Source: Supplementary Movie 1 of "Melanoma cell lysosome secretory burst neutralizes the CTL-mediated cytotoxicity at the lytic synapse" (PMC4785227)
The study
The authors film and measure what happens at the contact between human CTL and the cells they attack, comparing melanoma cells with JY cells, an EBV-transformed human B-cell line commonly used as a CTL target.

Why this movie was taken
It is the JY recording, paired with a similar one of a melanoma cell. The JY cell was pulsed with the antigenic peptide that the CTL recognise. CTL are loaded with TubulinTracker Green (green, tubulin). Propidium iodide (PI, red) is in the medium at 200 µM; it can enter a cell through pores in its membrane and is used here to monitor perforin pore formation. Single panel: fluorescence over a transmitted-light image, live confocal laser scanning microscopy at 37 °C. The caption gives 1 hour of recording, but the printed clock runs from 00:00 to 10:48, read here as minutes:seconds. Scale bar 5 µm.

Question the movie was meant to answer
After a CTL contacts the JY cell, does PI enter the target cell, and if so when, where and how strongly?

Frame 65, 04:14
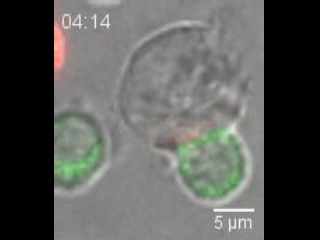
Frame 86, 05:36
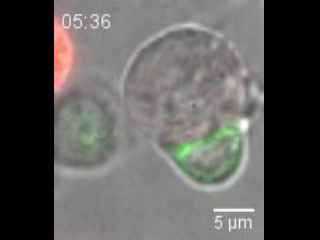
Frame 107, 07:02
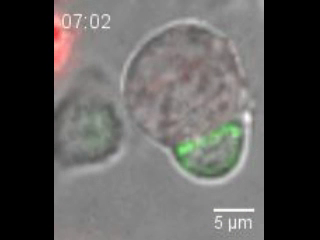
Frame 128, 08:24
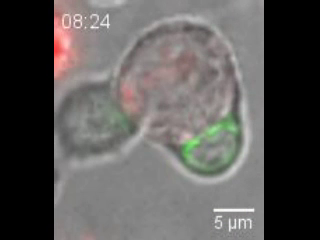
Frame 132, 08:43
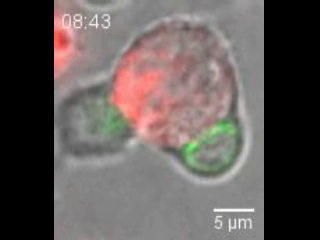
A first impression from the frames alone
Two contacts with similar delays give very different breaches: a slow leak, then rapid filling. Seen: PI appears beside the first CTL by about 04:00, roughly a minute after touch, and leaves only a slowly deepening tint that levels off near 07:16. At the second contact PI appears at 08:19-08:24, again about a minute after touch, and reaches the far side by about 09:31. Established: sublethal CTL hits can add up in other targets, and calcium entry triggers membrane repair. Inference: either the first hit used up the target's repair capacity or otherwise sensitised it, or the second CTL simply released more perforin. The similar delays suggest that recognition and first release were comparable and that the dose, or the target's response, differed. This is one cell, and the two synapses may lie at different depths.

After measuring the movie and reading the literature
Two killer T cells wound one cell unequally
In one filmed target cell, dye seeped in weakly beside a first killer T cell and almost stopped after about three minutes, then flooded in beside a second killer T cell; why the two entries differed was not tested.

What is missing comes first: nobody recorded perforin release, target calcium, repair or depth here, and there is one cell. The cause of the contrast is therefore untested. The contrast itself is seen, in 1 of 1 JY cells filmed with PI and in 0 of 1 other testable movies.

Red appears at 04:00, only beside the first CTL, about 55 s after touch. The local excess peaks near 04:34 and fades to nothing by about 07:10. Whole-cell uptake slows from 0.082 to 0.009 units per second before the second hit. About two-thirds of this small uptake came after the local peak, so the first reader's slowly deepening tint is correct: a leak that decays over three minutes. Closing or resealing of pores is inferred; slow binding of PI could also shape the tail.

At 08:19-08:24 red appears beside the second CTL and reaches the far side by about 09:31. The initial whole-cell rate is 12-19 times the first, whichever mask is used. These are clipped display units, not a dose. A dead cell in the corner brightened about 1.4-fold over the same period, too little to explain it.

The similar delays are not secure. The second CTL's processes reached the target from about 06:00 and its body at 07:12-07:31, out of focus. "About a minute" holds only from body contact, so equal recognition does not follow.

Dye from the first hit had nearly evened out in the imaged plane before the second, so depth alone is an unlikely cause. My best guess is unequal effective dose (about 50%), with sensitisation by the first hit next (about 30%). The first CTL's tubulin was brighter at its far pole when its breach began and turned within about 20 s; the second CTL's was already forward. Yet the first then stayed polarised without a second step, so tubulin position does not explain the difference.

Fig. 1d prints this cell as typical without remarking on two hits. Final PI per conjugate (Fig. 1f) could depend on how many CTL attack; that is inference from this one cell.

In the D10 movie one entry began beside one of three CTL, in unknown contact order. Movies 9 and 10 lack PI.

The nearest opened paper, PMC8410835, already reports sublethal pores, additive hits and variable hit strength. What is left is one clear example in a human B-cell line target.

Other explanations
1. Target sensitised or repair capacity spent by hit 1: about 30%. For: same cell, about 4 min later. Against, weakly: no renewed entry beside CTL1 before hit 2. During hit 2, red beside CTL1 exceeded the far side by about 18-20 (523-542 s) but stayed below the cell centre, as a front spreading from CTL2 would give. Renewed entry there is not excluded.

2. General lysis from hit 1 that happens to open beside CTL2: about 10%. Against: at 518 s CTL2 face 106, far side 13.5.

3. Depth explains the whole difference: about 5%. Against: PI had nearly evened out in the imaged plane (about 7-10 around the rim, 13 at centre) before hit 2, so low total uptake is not just a missed plane. Depth may still alter local peaks and CTL2 tubulin.

4. Display or gain: about 5%. The dead cell at the left edge varied from 74 to 124 and rose from 86 to 124 between frames 124 and 136, about 1.4x, overlapping hit 2. This counts somewhat against a clean comparison but cannot give a 12-19x change beginning on one side.

5. Slow rise after hit 1 as PI binding nucleic acid rather than leak: open; the centre became brightest.

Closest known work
Nearest: PMC8410835 (opened, passages). Same: reversible perforin pores, additive hits from several CTL, variable hit strength per contact, and the suggestion that repair may strengthen or weaken susceptibility to later hits. Differs: calcium and nuclear reporters in engineered fibroblasts and melanoma cells; its abstract calls killing of B lymphoma cells a binary yes/no process. A model with variable damage between earlier and last contacts fitted worse. Left as new: one example of graded PI entry from two CTL into one human B-cell line target.

PMC7867409 (opened, passages): same group; lytic content varies between CTL and dictates killing; no paired hits.

PMC5826174 (opened, passages): review; release may precede MTOC polarisation, citing Bertrand 2013. PMC3625254 (Bertrand) could not be opened.

PMC6881447 (opened, passages): membrane repair protects cells from acute perforin lysis; purified perforin.

PMC9288431, PMC9395514 (not opened; listings): ESCRT and acid sphingomyelinase repair. Lopez 2013 seen only as a citation.

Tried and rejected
Repeated frames (28) removed from timing. Twelve jittered masks keep sign and size. A focus jump at frames 44-46 precedes both hits. Depth, display and general lysis are unlikely as sole causes. Tubulin position as sole cause rejected. Far-side lag as a test of diffusion dropped: thresholds and distances differ. My first wording of hit 1 as a brief breach was withdrawn: most uptake came after the local peak. Figure labels fit 5 s per frame against 4.8 s in the movie (inference). D10 measured: background 4; rim beside the lower-left CTL was already 3.5-8 at frames 150-160, then 13.6 to 28 at frames 162-166; centre then rose to 36.

